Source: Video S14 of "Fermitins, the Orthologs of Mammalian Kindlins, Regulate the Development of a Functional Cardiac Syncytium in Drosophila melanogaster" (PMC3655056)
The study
The authors remove or silence Fermitin 1 and Fermitin 2 (Fit1, Fit2), the two Drosophila orthologs of the integrin-binding protein Kindlin-2, in the fly heart and examine the structure and beating of the adult heart.

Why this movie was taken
It is one of a set comparing genotypes. This fly carries the Fit1Δ161 deletion (1.7 kb of Fit1 removed) and a UAS-Fit2 RNAi transgene, but not the Hand-Gal4 driver used to switch the RNAi on in the heart; it serves as a no-driver comparison. Adult females, 5-7 days old, were opened ventrally in artificial haemolymph to expose the heart on the dorsal cuticle, and segments A2-A3 were filmed. There is no fluorescent marker. This is a processed movie: each frame is the greyscale difference from the preceding frame, so dark pixels mean movement and white means none. Single panel; 300 frames covering about 10 s (about 0.03 s per frame). No printed clock or scale bar; orientation is not stated.

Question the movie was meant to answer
How does the heart move over time in this genotype, and how are movements in different regions related in time?

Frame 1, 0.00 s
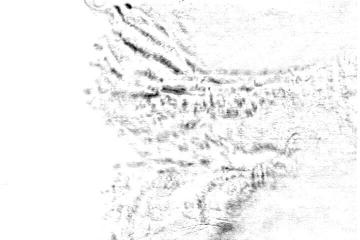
The heart of an adult fly is a tube one cell layer thick, in which paired cardiomyocytes carry mostly circular myofibrils that narrow the lumen when they shorten. Alary muscles and matrix fibres suspend it from the dorsal cuticle, and longitudinal muscle lines its ventral side. In other work the beat is myogenic: electrical excitation passes between coupled cardiomyocytes, so neighbouring regions shorten almost together or in a rapid wave. Integrins anchor the myofibrils to matrix and to adjoining cells, and Kindlins help activate and stabilise those integrins. This fly lacks part of Fit1, but without the Hand-Gal4 driver its heart should keep Fit2, so the movie tests whether the remaining Kindlin supports coordinated beating.

The heart is already in motion, caught in some phase of a beat. Tissue is displaced along both probable walls and in short patches between them, perhaps myofibrils of the wall. Oblique strands converging on the tube also move, probably alary or other suspending fibres tugged by it. Displacement is strongest toward one end of the exposed stretch and fades along the tube, which could reflect a travelling wave, uneven attachment or focus. A difference image cannot separate shortening from relaxation, and one frame cannot establish timing.

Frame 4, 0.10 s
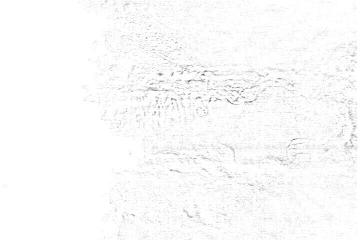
The heart wall is slowing toward a near standstill: one stroke ends within about 0.1 s. Both probable walls lose speed over the same few frames, their broad bands of displacement thinning to fine lines as each frame carries the tissue a shorter distance. The oblique suspending strands quieten with them, as expected if they are passively pulled by the tube, though active alary shortening is not excluded. This is the end of relaxation: the kymograph shows the wall easing outward here, and in the companion brightfield recording of the same heart (Video S13) both walls drift away from the lumen and settle. The slowing probably marks stretched fibres finishing the reopening of the lumen.

Small movements persist in one wall, including short crosswise streaks that may be circular myofibrils, and weak motion becomes clearer at the far end as the rest fades. That could be a slight conduction or mechanical lag. Still, the shared decline argues against a slow wave and suggests that coupling and anchorage hold across most of this stretch, which one stroke cannot prove.

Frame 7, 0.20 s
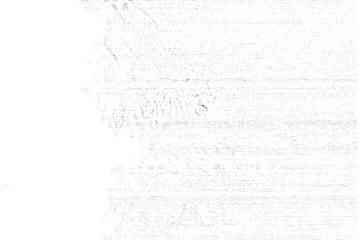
The heart has come to a brief rest and may now be starting its next stroke from one end. Displacement along both walls fades by 0.13 s and is almost gone by 0.17 s. The far end goes quiet with the rest, so any lag suggested earlier is no more than a frame or two. The cardiomyocytes are relaxed with the lumen open: in the companion brightfield recording of this heart both walls sit at their outermost position, so this is diastole.

By 0.20 s, the crosswise streaks between the walls, probably circular myofibrils, are shifting again near one end, along with a small round body beside them and fine strands at that edge of the preparation. The walls remain almost still. In the brightfield recording this tissue slides lengthwise toward that end with hardly any narrowing, so a neighbouring, perhaps unfilmed, part of the heart is probably starting to contract and tugging this stretch. Body-wall muscle twitching is also possible. The faint lengthwise banding is probably camera noise.

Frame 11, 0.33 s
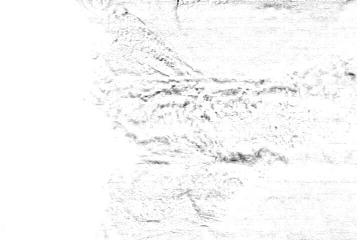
The heart is contracting, and the contraction travels along the tube. At 0.23 s the crosswise streaks, probably circular myofibrils, and the oblique strands on both sides move at the end that stirred first, while the rest is nearly still. Wall movement strengthens there by 0.27 s and reaches the far end by 0.30 s. By 0.33 s the strands have quietened while both walls still move farther along, so the first region also slows first. The kymograph shows the wall moving quickly toward the lumen, and in the companion brightfield recording both walls close in together.

A lag of about two frames (0.07 s) fits excitation spreading between coupled cardiomyocytes, although mechanical pull from contracting neighbours could contribute. It revises my earlier view that regions move almost together: they follow in rapid sequence. The strands and the nearest wall start within a frame of each other, and the strands on both sides are drawn toward the lumen, so the narrowing heart probably pulls them; active alary shortening is not excluded.

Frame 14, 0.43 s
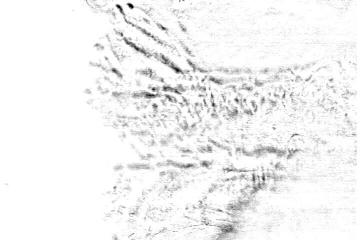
The heart turns around with hardly a pause and begins to relax, again from the end that led before. At 0.37 s the wall on the side opposite the thick oblique strands is almost still, but those strands, the adjoining wall and the small round body are already moving. By 0.40 s both walls and the crosswise streaks, probably circular myofibrils, have joined in. By 0.43 s motion has weakened in the first wall patch while strengthening farther along and in the oblique tissue on the opposite side.

The lull is peak shortening: in the kymograph and the companion brightfield recording the walls stand closest together around 0.33-0.40 s and then move outward, so this second stroke is relaxation and refilling. Relaxation could follow the same order as excitation because the cells activated first also relax first. The strands return outward with the nearby wall, so elastic recoil explains them well. In another fly, Calliphora, systole stretches the elastic fibres that tie alary muscles to the heart (PMC10822924).

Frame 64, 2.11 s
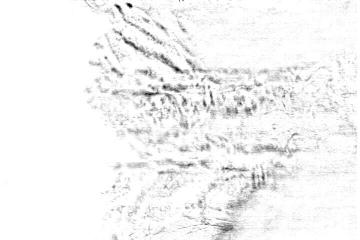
The heart has settled into a repeating beat of two strokes and a rest, and it returns to nearly the same state as 0.43 s. At rest, around 1.84-1.87 s, only faint slips persist in the crosswise, probably circular, myofibrils. The contraction is strong at the leading end by 1.94 s and is moving the wall farther along by 2.01 s, as the strands there quieten. After a brief lull in the opposite wall, relaxation starts from that same end at 2.04 s and involves most of the stretch by 2.11 s.

Four cycles separate 0.43 s from 2.11 s, about 0.42 s each or 2.4 beats per second, and the latest takes 0.40 s. Successive beats need not be equally spaced, but each contraction is followed by its relaxation after about 0.13 s. No region drops out or keeps its own rhythm in these beats, consistent with remaining Fit2 supporting coupling and anchorage, although proving that needs the other genotypes.

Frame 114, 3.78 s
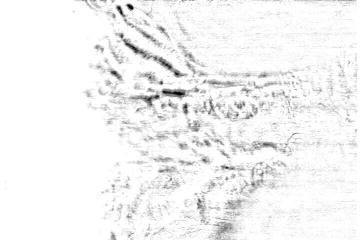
The heart is keeping the same two-stroke beat, with no sign of a new rhythm or a region dropping out. The last beat runs from the relaxation stroke at 3.31 s to the matching phase at 3.78 s. The walls slow through 3.41-3.44 s and rest near 3.51-3.55 s. Strands on both sides of the leading end move by 3.61 s, most of both walls by 3.68 s, and after a lull at 3.71 s the relaxation stroke is strong. Cycles of 0.40-0.41 s earlier in this interval give way to one of about 0.45 s, so pacing has begun to slow, to about 2.2 beats per second.

Relaxation tapers off while contraction begins sharply, as expected if refilling is elastic and contraction active. Near the end of rest the small round body shifts while the walls barely move. It comes back to the same place in each diastole, so it is tethered beside the heart and is probably being tugged by tissue already shortening. The recurring order suggests reliable coupling in this no-driver heart, where Fit2 should remain.

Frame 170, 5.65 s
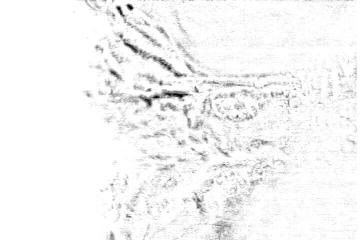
The heart keeps its pattern of contraction, tapering relaxation and rest, but has been beating more slowly. The four cycles since 3.78 s last about 0.48, 0.50, 0.45 and 0.46 s, or 2.0-2.2 beats per second, against 0.40-0.41 s before the slowing began. Contraction and relaxation stay about 0.13 s apart, so the extra time falls in the late tail of relaxation and in diastole; pacemaker drift or altered stretch could do this.

In the latest beat the walls slow through 5.28-5.32 s and barely move at 5.38-5.42 s. At 5.48 s the crosswise, probably circular, myofibrils and the strands stir at the leading end; contraction is strong by 5.55 s, and by 5.59 s those strands have quietened while the walls farther along still move. The order is unchanged, as expected if excitation spreads repeatedly from the same side.

A granular oval beside one wall, possibly a pericardial cell, moves during relaxation, probably carried by the heart.

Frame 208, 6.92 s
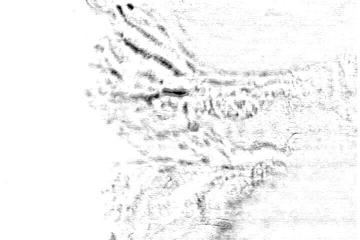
The heart returns at 6.92 s to the relaxation phase seen at 5.65 s, with a similar pattern and strength of wall and strand movement, but its pacing has been uneven. The three cycles between begin with a short one of 0.36 s, from about 5.49 to 5.85 s, which ends the slow stretch, followed by 0.46 and 0.43 s. The contractions keep their order and extent, so the timing of the pacemaker has varied rather than the response of the muscle.

The cardiomyocytes slow through 6.56-6.59 s and rest by 6.66 s. At 6.69 s, faint slips of the crosswise, probably circular, myofibrils and the small round body precede the stroke, as if tugged by heart tissue activated first, perhaps outside the view. Tissue on both sides of the leading end moves by 6.76 s while the far walls stay still; by 6.82 s both walls are moving, and by 6.86 s they slow. This repeated spread suggests intact conduction and mechanical linkage, plausibly supported by remaining Fit2.

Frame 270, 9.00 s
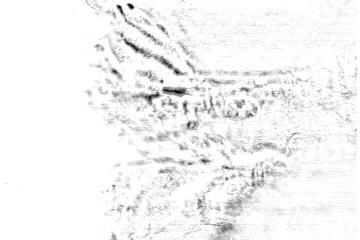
The heart keeps the same movement pattern: relaxation at 9.00 s closely matches that at 6.92 s in both walls, strands and granular oval. The 2.08 s between them holds five cycles; the first takes about 0.46 s and the rest 0.40-0.41 s, so pacing has steadied near 2.5 beats per second.

Relaxation fades gradually through 8.63-8.66 s to rest at 8.73-8.76 s. By 8.83 s tissue on both sides of the leading end moves while the far walls are still; by 8.90 s motion reaches the far end, and by 8.93 s most of the stretch slows together. Excitation thus probably enters from the same side each time and spreads through coupled cardiomyocytes.

The faint slips at rest here outline lengthwise fibres along one wall and the strands, so they are not only circular myofibrils. In the companion brightfield recording this tissue is still creeping outward, as in late elastic refilling, while beginning to slide toward the leading end. The steady pattern is compatible with remaining Fit2 being sufficient for coordination, but needs the other genotypes.

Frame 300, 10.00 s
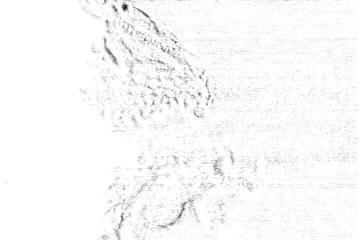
The heart is beginning another contraction as the movie ends, and the leading end is again recruited first. At 10.00 s the suspending strands and nearby fibres on both sides of that end move, but along one wall motion stops sharply just past the small round body, while tissue farther along is still. In the beat before, movement was just passing this limit at 9.63 s and had reached the far end faintly by 9.67 s. The limit holds from beat to beat: tissue beyond it starts about two frames (0.06-0.07 s) after the leading end. That suits an excitation front crossing coupled cardiomyocytes with a delay there, though a stiff attachment or a valve between heart chambers could also hold back the pull.

The last full contraction is over by the lull at 9.73 s, whereas relaxation, strong at 9.77 s, fades through 9.90 s to rest at 9.93 s, still brisk contraction and slower refilling. The last onset-to-onset interval is about 0.39 s, much like the cycles just before it. Across the whole movie the order never reverses and no region drops out, as expected if Fit2 suffices here.

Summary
The fly heart is a muscular tube that repeatedly narrows and refills, tugging the fibres that suspend it. Over 10 s this heart made 23 full contractions and began another. Each beat has a sharp contraction, a lull of about a frame, a tapering relaxation and a rest (for example 1.84-2.11 s). The kymograph gives the direction at one wall, quickly inward and then more slowly outward, and the companion brightfield recording of the same heart (Video S13) shows both walls closing in and then opening. The rest is therefore diastole. The same end moved first in every beat. The mean cycle was 0.43 s (about 2.35 beats per second), but cycles lengthened to 0.45-0.50 s between roughly 2.8 and 5.5 s, one of 0.36 s followed, and after two more uneven beats pacing settled near 0.40 s from about 7.2 s. Wall excursion showed no trend.

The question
The movie answers the question clearly for this heart. It beats regularly with modest rate variation, and regions move in a fixed, rapid sequence. Motion starts at one end and reaches the tissue farther along about two frames (0.06-0.07 s) later in all 23 contractions, as at 0.23-0.30, 8.83-8.90 and 9.63-9.67 s. Both walls take part, and no region drops out or keeps its own rhythm. The companion movement movies put this in context. In the w1118 heart (Video S10) both ends move in each of 21 beats, whereas in the heart lacking Fit1 with Fit2 also silenced (Video S16) one side beats in most cycles while the other stays nearly quiet through many of them. That contrast supports remaining Fit2 as what preserves coordination here, though with one animal per genotype it does not prove it. The anatomical direction of the wave is not known.

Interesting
First, the beat slows temporarily, while contraction and relaxation stay about 0.13 s apart and excursion is unchanged, so the late tail of relaxation and diastole lengthen. Pacemaker drift or stretch feedback could do this. I am fairly sure of the slowing, not its cause; longer recordings with calcium or voltage imaging, across genotypes, would test it.

Second, suspending strands and the nearest wall start within a frame of each other in every contraction, and the strands are drawn toward the lumen. This favours passive pull by the heart, as in Calliphora, where systole stretches the elastic fibres of the alary muscles (PMC10822924), but does not exclude active alary shortening. Just before each contraction, tissue at the leading end also slips lengthwise toward that end, as if an unfilmed neighbour shortens first. Calcium imaging in alary muscle, cutting single strands and a wider field would distinguish these.

Third, the delay is concentrated rather than spread evenly. Tissue up to the small round body starts almost together, tissue beyond it about two frames later, and there is little added delay after that. The same limit is visible at 9.63 and 10.00 s. This could be slowed conduction at a cell boundary, a stiff attachment, or one of the valves that divide the adult heart into four chambers (PMC10822924). The step is fairly secure within the 0.03 s frame interval, its cause is not; faster imaging of calcium and wall displacement, then staining for junctions, matrix and valve cells, would test it.

